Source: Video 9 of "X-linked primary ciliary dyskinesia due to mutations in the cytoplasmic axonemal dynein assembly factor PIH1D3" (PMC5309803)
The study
The authors look for gene changes in patients with primary ciliary dyskinesia, an inherited disorder of motile cilia, and study the gene PIH1D3 in patients' airway cells and in zebrafish. The zebrafish line hi1392Tg carries a transgenic insertion in the fish gene pih1d3.

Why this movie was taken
It is the control for a matching movie of the same organ in a hi1392Tg mutant. It shows the olfactory placode of a control sibling ("ctl sib") embryo, anaesthetised with Tricaine and mounted on a slide. Imaging is high-speed, label-free transmitted light (DIC, 40x water-immersion objective), so grey levels show optical contrast only and there is no fluorescent marker. Single panel. The printed clock runs from 0 to 0.3243 s over about 100 frames, roughly 3.3 ms apart. Scale bar 10 µm. The embryo's age is not given for this movie; related cilia imaging in the paper was at 48 h post fertilization.

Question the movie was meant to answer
What do the cilia of the olfactory placode do in a control sibling: is there any movement, where, and with what pattern?

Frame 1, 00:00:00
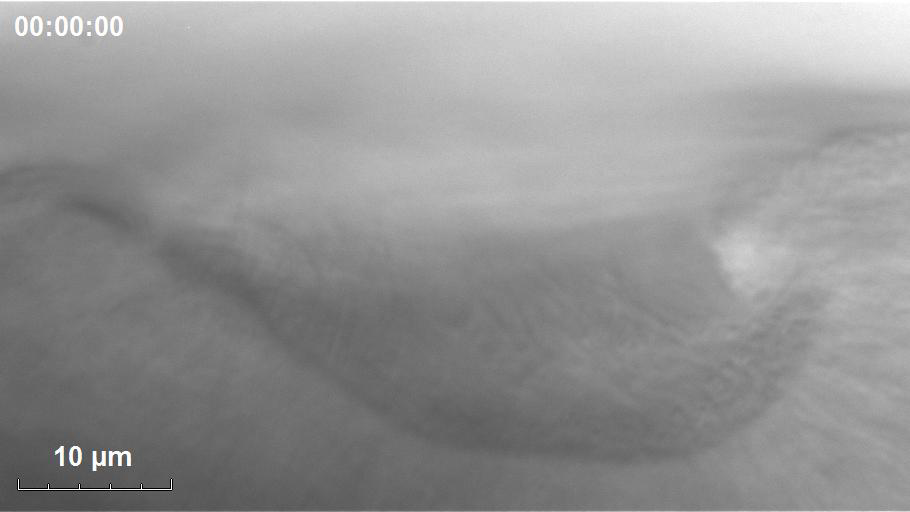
The olfactory placode of this control sibling has formed an open pit, and its epithelium curves as a cup roughly 40 µm across between two raised rims, facing the surrounding water. In zebrafish, other work finds two kinds of ciliated cell here. Olfactory sensory neurons carry odour-receptor cilia that lack dynein arms and are immotile (PMC10810531), while multiciliated cells around the rim carry motile cilia that beat at tens of hertz and draw fresh water across the receptors (PMC9940908). Axonemal dynein arms power that beating by sliding neighbouring microtubule doublets. Proteins of the PIH family help assemble these arms in the cytoplasm before they enter the cilium (PMC6008050), so losing pih1d3 would be expected to weaken or stop the beat. This control sets the normal pattern for comparison with the mutant; at 2.5 ms per frame, a 25 Hz beat would be sampled about 16 times per cycle.

At this moment the pit is ciliated: fine, faint streaks rise from the sloping wall and cross the lumen, probably individual cilia or small bundles seen by refractive contrast. They lie at differing angles, but one frame cannot tell beating cilia from stationary ones. Tricaine suppresses muscle movement, and should leave dynein-driven beating largely intact.

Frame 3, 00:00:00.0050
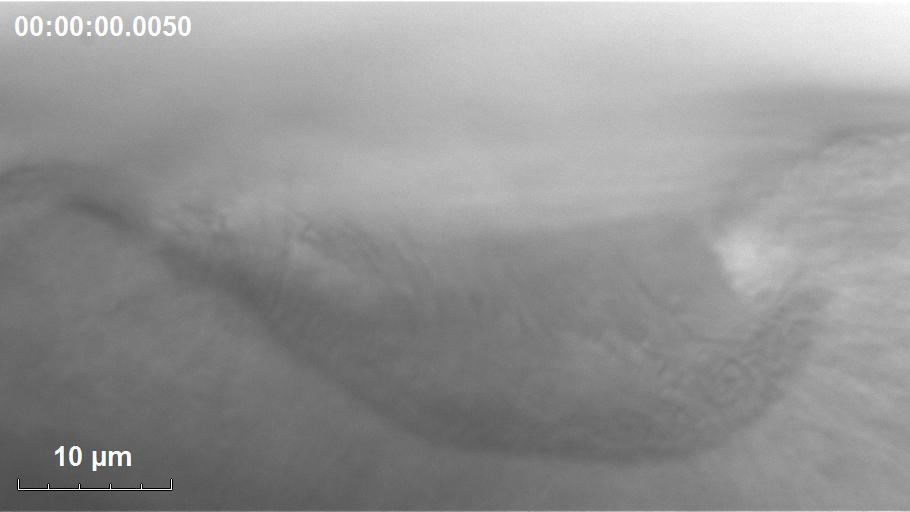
Cilia along the sloping wall just inside one rim are moving: within 5 ms their arrangement has changed while the epithelium beneath them holds its outline. Faint at the start, they first show as a few oblique, parallel streaks above the slope, then as a wider set of curved arcs reaching into the lumen, with finer striations near the wall and new contrast close to the rim. A still epithelium argues against muscle twitch or drift, and thermal jitter would hardly reshape a whole tuft by micrometres this fast. Dynein-driven bending is the likely cause, probably in the multiciliated cells expected near the rim.

The arcs lie roughly side by side, suggesting neighbouring cilia bend together. At 25 Hz, 5 ms would be only an eighth of a cycle, so neither stroke direction nor rhythm can be read yet, and some cilia may simply have swung into focus. Fine texture along the opposite wall also shifts, more weakly, hinting at movement there too.

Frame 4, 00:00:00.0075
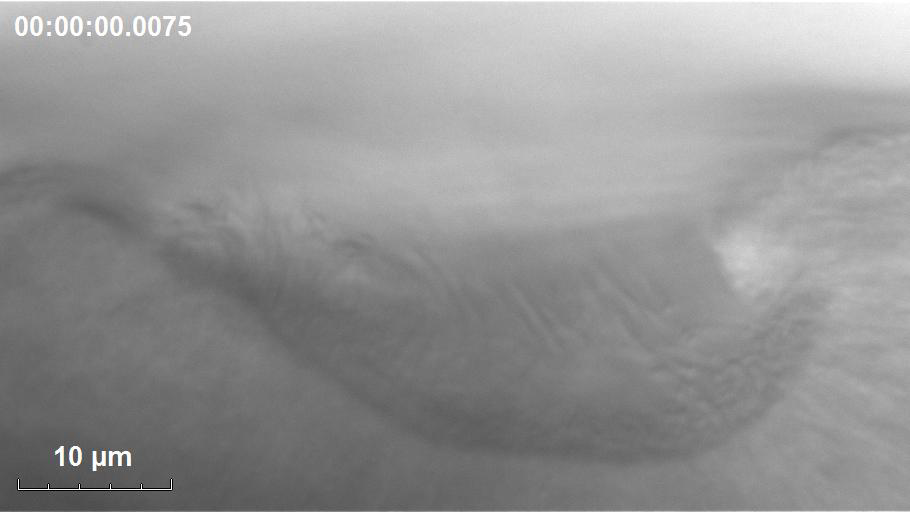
Cilia on both sides of the pit now appear active, not just the tuft inside one rim. In 2.5 ms that tuft has changed posture again: its outer arcs lie about 2 µm further into the lumen, while closer to the rim fine, more upright streaks have emerged. If the arcs are the same cilia, they are sweeping at roughly 1 µm per ms, plausible for dynein-driven beating at tens of hertz.

Upright cilia by the rim beside strongly curved ones deeper in suggest that the tuft spans different phases of the stroke, as in a travelling wave, though differently oriented cells could look the same. Toward the opposite wall, long, nearly straight, parallel cilia have sharpened across the lumen, and the texture along that wall has rearranged. This strengthens the earlier hint of movement there, although some may have swung into focus. The epithelium itself stays still. No cilium has yet visibly completed a cycle.

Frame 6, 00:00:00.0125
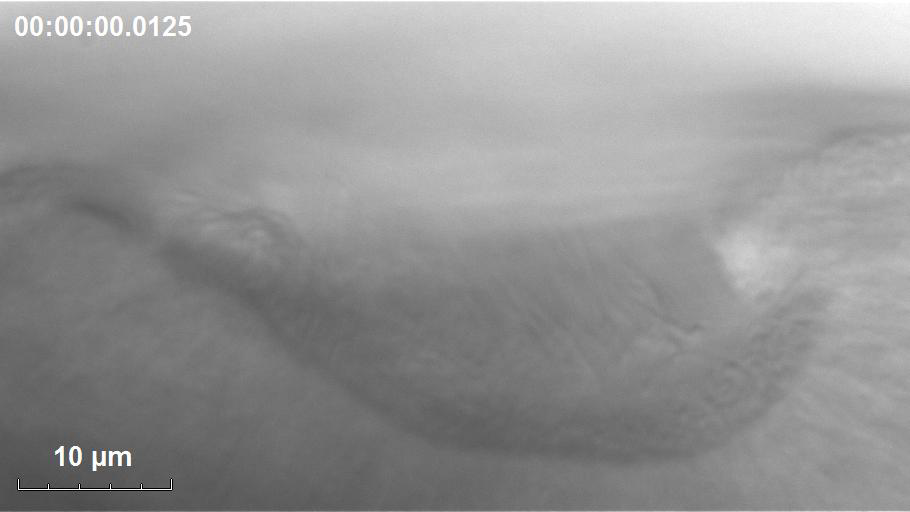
The cilia inside the first rim are passing through different phases of their stroke, with activity now concentrated near the rim. The outer arcs that reached into the lumen largely vanish by 0.0100 s, so those cilia have probably swept down toward the wall or left the focal plane. Meanwhile, the formerly upright cilia by the rim give way to curved ones, and by 0.0125 s the tuft is a compact hood arched toward the lumen. A fresh bend forming near the rim as deeper arcs disappear fits a wave passing along the tuft, but a second pass is needed to show it repeats.

Toward the opposite wall, the long parallel cilia shift and fade, and a sharp kink appears near their bases. Such local bending, where dynein sliding is converted into curvature, strengthens the case for active motility there, though cilia crossing in projection could mimic it.

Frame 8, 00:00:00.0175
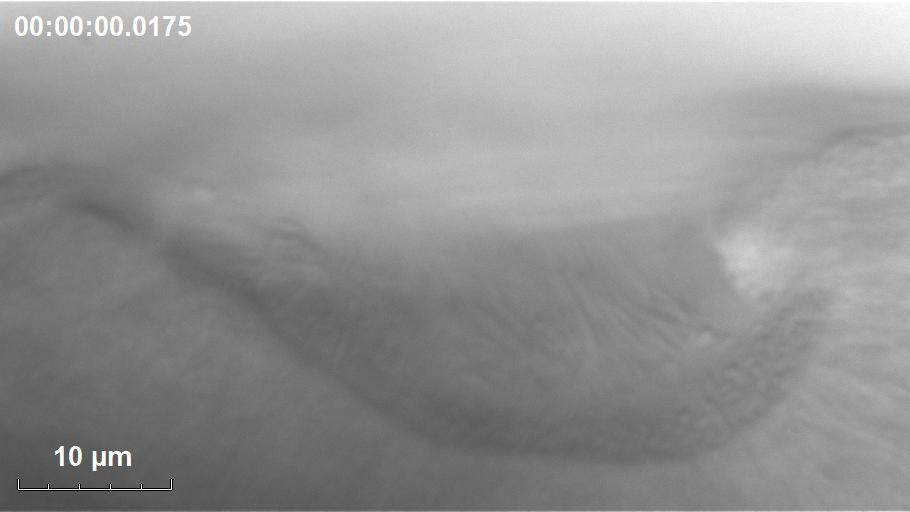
The bend in the rim tuft is moving down the slope into the pit, as expected if dynein-driven curvature is passing along the cilia or from one cilium to the next. The broad hood beside the rim tightens into a compact, dark bundle by 0.0150 s, then opens into fainter arcs with fine striations beneath. Its crest shifts about 2 µm toward the lumen in 5 ms, slower than the roughly 1 µm per ms estimated earlier. The cilia nearest the rim lose contrast, probably because they have bent flat or left focus. Arcs also moved into the lumen earlier, so this may be a second pass, but the tuft has not clearly regained a previous posture, so a beat frequency is still premature.

Toward the opposite wall, the basal kink is gone by 0.0150 s and long, nearly straight parallel cilia are again distinct, still visible at 0.0175 s. Such rapid loss of the kink fits a transient bend in motile cilia, though overlap or a focus change could also erase it. The epithelium remains still.

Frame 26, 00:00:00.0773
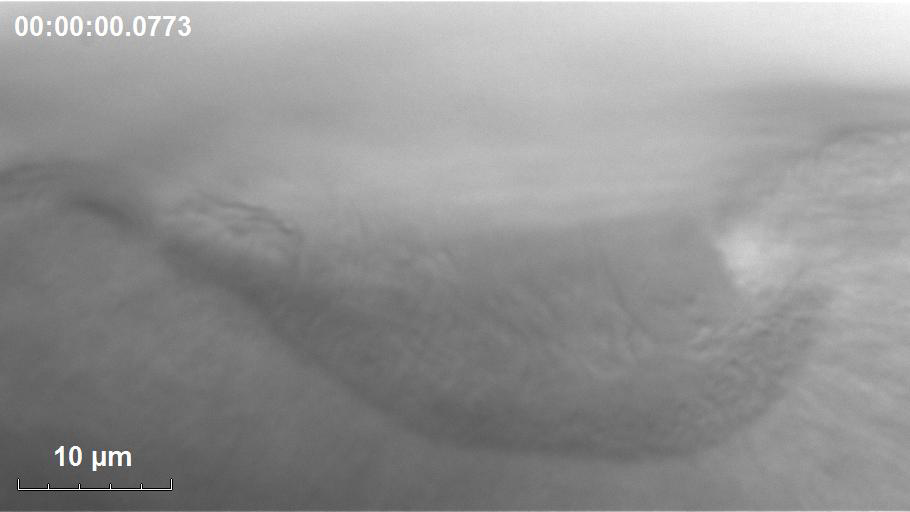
The cilia inside the first rim are beating rhythmically at close to 50 Hz. The hood beside the rim, last seen at 0.0125 s, is back at 0.0324 s and again at 0.0525 s, two returns of about 20 ms each. Between them the tuft flattens, opens into arcs that shift down the slope into the pit, and raises fresh cilia by the rim. The flattened bundle, with arcs opening beneath it, recurs at the same interval (0.0175 and 0.0374 s).

The next hood, at 0.0773 s, comes after about 25 ms by the clock. That cycle contains a 10 ms jump, from 0.0525 to 0.0623 s, across which the tuft advances only from hood to dark bundle. The cilia may have paused, or the clock may misjudge the gap, so this slower return should not set the rate.

Upright cilia appear by the rim at about 0.0700 s while the previous bend is still visible deeper down. Neighbouring cilia are therefore probably phase-shifted, as in a metachronal wave, perhaps coordinated by fluid coupling. The repeats rule out a one-off movement and, over a still epithelium, point to sustained dynein activity.

Toward the opposite wall, the long parallel cilia also recur, then give way to sparser, curved ones now, but their period remains uncertain.

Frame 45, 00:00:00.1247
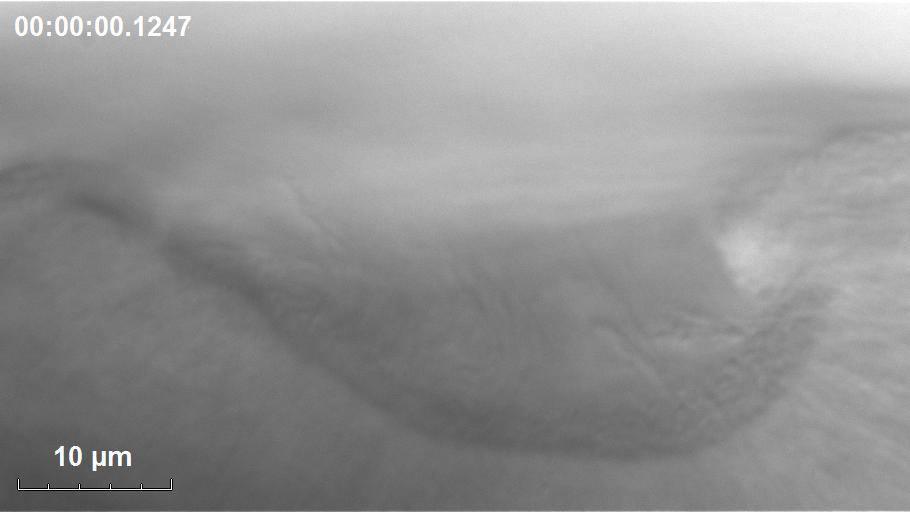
The cilia just inside the first rim are still beating through the same sequence of postures, so the rhythm is sustained. Upright cilia stand over the slope at 0.1098 s, fold into a hood beside the rim by 0.1148 s, and tighten into a dark bundle farther down the slope by 0.1198 s; by 0.1247 s only a few faint, oblique cilia remain in view. As the new hood forms, the previous bend persists roughly 6–8 µm deeper, strengthening the case for a metachronal wave travelling from rim into pit.

The beat holds at about 50 Hz with every cycle now visible. The hood of 0.0773 s returns at 0.0973 s and 0.1172 s, and the upright posture of 0.0898 s returns at 0.1098 s, each after 20 ms. Such regularity fits cilia whose dynein arms switch on and off in a stable cycle.

Cilia toward the opposite wall are again sparse and curved, as at 0.0773 s, yet the rim tuft is in a different phase. The two populations therefore probably beat without a fixed phase relationship. The epithelium stays still.

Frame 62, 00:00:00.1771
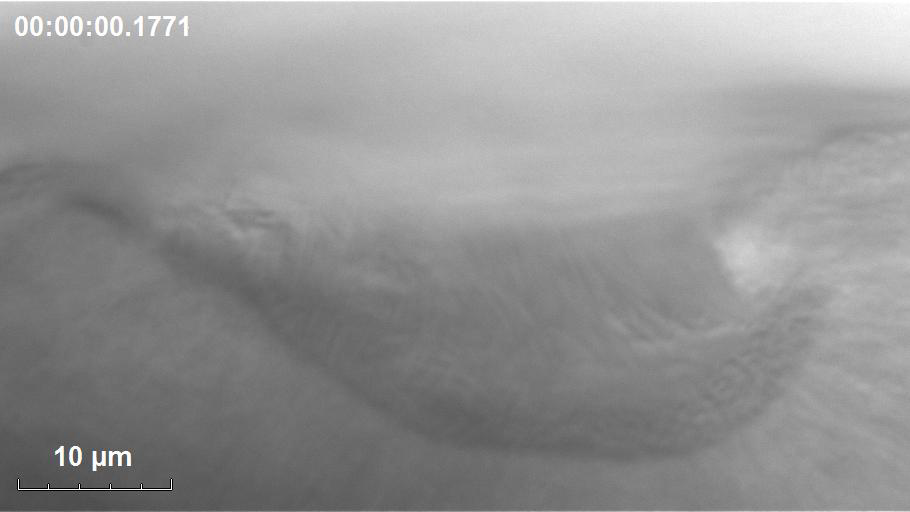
The cilia inside the first rim keep the same rhythm through this interval. Upright cilia with a dark bend just deeper in the pit, seen at 0.1522 s, return at 0.1721 s. The hood beside the rim, clear at 0.1572 s, is back at 0.1771 s. Both intervals are about 20 ms, and the gradual intermediate postures make a missed cycle unlikely. The beat therefore stays near 50 Hz.

Within the cycle, the hood forms in about 5 ms, flattens down the slope by 0.1646 s, and upright cilia then recover. Across the tuft the stroke comes later the deeper the cilia lie, so a metachronal wave probably runs from rim into pit. The bends themselves shift at roughly 0.5 µm per ms. They move only about as far as one cilium is long (around 9 µm in older larvae, PMC9940908), so the sweep of individual cilia must contribute.

Cilia toward the opposite wall are long and straight under the first hood but curved toward the wall under the second. After one rim cycle they have not returned to the same posture, which supports independent timing there. The steady repeat suggests intact dynein function; any resulting water flow is not visible.

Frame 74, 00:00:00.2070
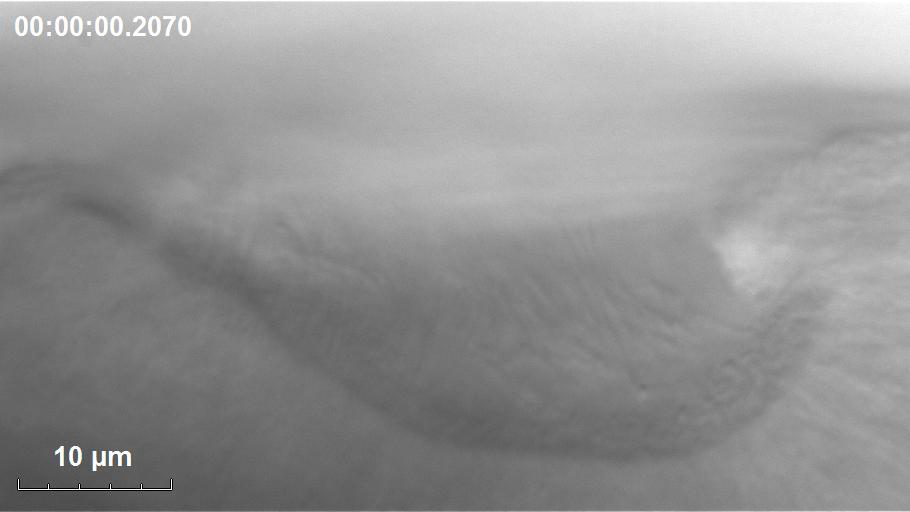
The cilia inside the first rim are still cycling through hood, flattened bundle and recovery at about 50 Hz. The hood seen at 0.1771 s returns near 0.1971 s, and the slightly later, flatter posture of 0.1796 s returns at 0.1996 s, each after 20 ms. Their shapes match less exactly from beat to beat than before, as expected if many overlapping cilia bend in slightly different ways each time, but the rhythm holds.

By 0.1946 s a new hood stands beside the rim while the previous bend persists about 7 µm deeper, then fades by 0.1996 s. The new crest moves into the pit at roughly 0.5 µm per ms. The order, rim first and pit later, supports a metachronal wave, although bending within individual cilia may contribute.

Toward the opposite wall, cilia curved toward their bases at 0.1771 s pass through long, parallel postures and look similar again only at 0.2021–0.2046 s. That 25–27 ms return suggests a slower beat there, near 36–40 Hz, so the two sides would drift steadily in phase. Each patch probably sets its own rate. The epithelium stays still.

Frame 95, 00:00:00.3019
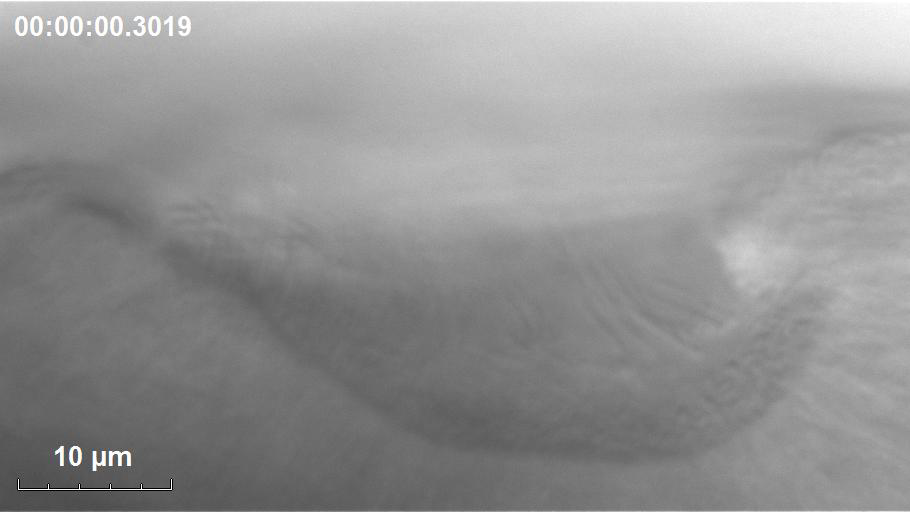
The motile cilia on both sides of the pit are still beating after about 0.3 s, as expected if their axonemal dynein is working normally. Inside the first rim, upright cilia beside a deeper bend recur at 0.2120 and 0.2320 s. Short bent cilia over a second bend are clear at 0.2569 s and return at 0.2769 s. Both gaps are 20 ms, so the rate is still about 50 Hz, with no sign of slowing up to that point. In between, at 0.2720 s, the tuft has opened into fainter, longer arcs, and by 0.2895 s little of it remains visible except beside the rim.

Cilia toward the opposite wall are long and parallel at both 0.2544 and 0.2769 s, but their details match poorly, so these postures do not fix a period. By 0.3019 s they form a sheaf of concentric arcs, so neighbours probably bend together, while the rim tuft shows only low, fine streaks. Gaps of up to 15 ms leave parts of these last cycles unseen. The epithelium holds its shape, and the surface of the pit floor shows no comparable beating.

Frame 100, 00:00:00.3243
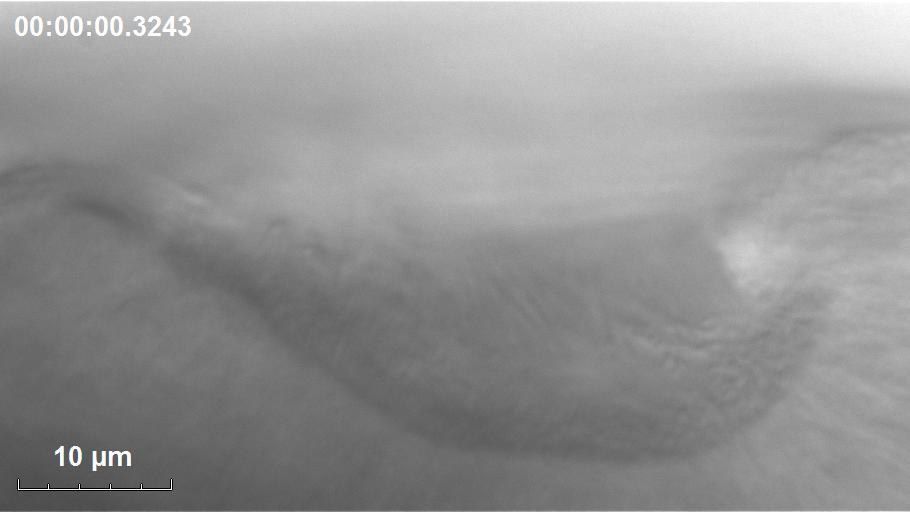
The cilia on both sides of the pit go on bending through the end of the recording. Inside the first rim, low arcs with a second bend deeper in the pit appear at 0.3043 s, flatten along the slope by 0.3118 s and leave only low streaks at 0.3143 s. By 0.3194 s a compact hood and a deeper bend stand out, with one upright cilium between them, then break up by 0.3243 s. The repeated pairing of a rim bend with a deeper one again fits a metachronal wave. The two pairs are 15 ms apart, less than one 20 ms cycle, but the first resembles the early, rising part of the stroke and the second the hood that follows. With gaps of 5–7.5 ms here, this stretch neither confirms nor contradicts the 50 Hz rate.

Toward the opposite wall, concentric arcs straighten by 0.3143 s, then bend at their bases and lie wavy against the wall by 0.3243 s, probably most of one dynein-driven stroke. Overall, this control shows sustained, locally coordinated beating along both side walls over a still epithelium; flow itself was not measured.

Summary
The olfactory pit of this control sibling carries motile cilia along both side walls, over an epithelium that stays essentially still. Inside the first rim, the cilia change posture within 5 ms. A compact hood arched at 0.0125 s slides down the slope, flattens, and re-forms at 0.0324 and 0.0525 s. The same sequence continues through the recording. Where the frames run without long gaps, every return takes about 20 ms, so the tuft beats near 50 Hz by the printed clock; one apparently longer cycle, 25 ms ending at 0.0773 s, spans a gap in the frames. A second bend often lies about 6–8 µm deeper, and the stroke comes later the deeper the cilia lie, fitting a metachronal wave from rim into pit. Cilia on the opposite wall alternate between long, parallel postures (0.2070 s) and curved or wavy ones (0.0773, 0.3243 s). They beat more slowly and less uniformly, at roughly 34–44 Hz. Dynein-driven microtubule sliding is the likely motor, and the expected role is drawing water across the receptors.

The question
The cilia do move: they beat rapidly and repeatedly along both side walls, most clearly just inside the first rim, while the surface of the pit floor shows no comparable beating. The movie answers whether and where clearly, and the pattern partly. The hoods at 0.0125, 0.0324 and 0.0525 s and the interval 0.1522–0.1771 s show the repeated postures. Local coordination is well supported, but the metachronal wave is an inference. Effective and recovery strokes, the three-dimensional waveform and water flow remain unresolved, because cilia overlap and leave focus. In the matching mutant movie the wall cilia stand straight and show no beat, as expected if pih1d3 is needed for motility, but one embryo of each kind cannot prove the cause.

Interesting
First, the rim bends move into the pit at roughly 0.5 µm per ms, while their 6–8 µm spacing and 20 ms period imply 0.3–0.4. The mismatch suggests that part of the movement is the sweep of single cilia, which are about as long as the spacing (around 9 µm at 4 days, PMC9940908). I am fairly sure of the rim-to-pit order, only moderately sure of a true wave; sparse labelling of single cilia would separate the two.

Second, 50 Hz is about twice the 20–26 Hz reported for 4-day-old noses (PMC8393663, PMC9940908). Age, temperature or clock calibration could explain this; a timed reference in the same recording would settle the absolute rate. The strongest beating lies along the side walls, as expected if multiciliated cells ring the rim and immotile sensory cilia cover the bottom (PMC8393663). Weaker rhythmic motion reaches the lumen just above the floor, perhaps from long wall cilia or cilia outside the focal plane. Imaging at several depths, then labelling each cell type in the same embryo, would test it.

Third, the two walls beat at different rates, so they cannot keep a fixed phase, and each patch probably sets its own rhythm. Zebrafish noses are known to be divided into local frequency patches (PMC9940908), so I am fairly confident. Longer, evenly timed recordings would measure how stable each patch is, and tracer beads would show whether the mismatch affects flow.

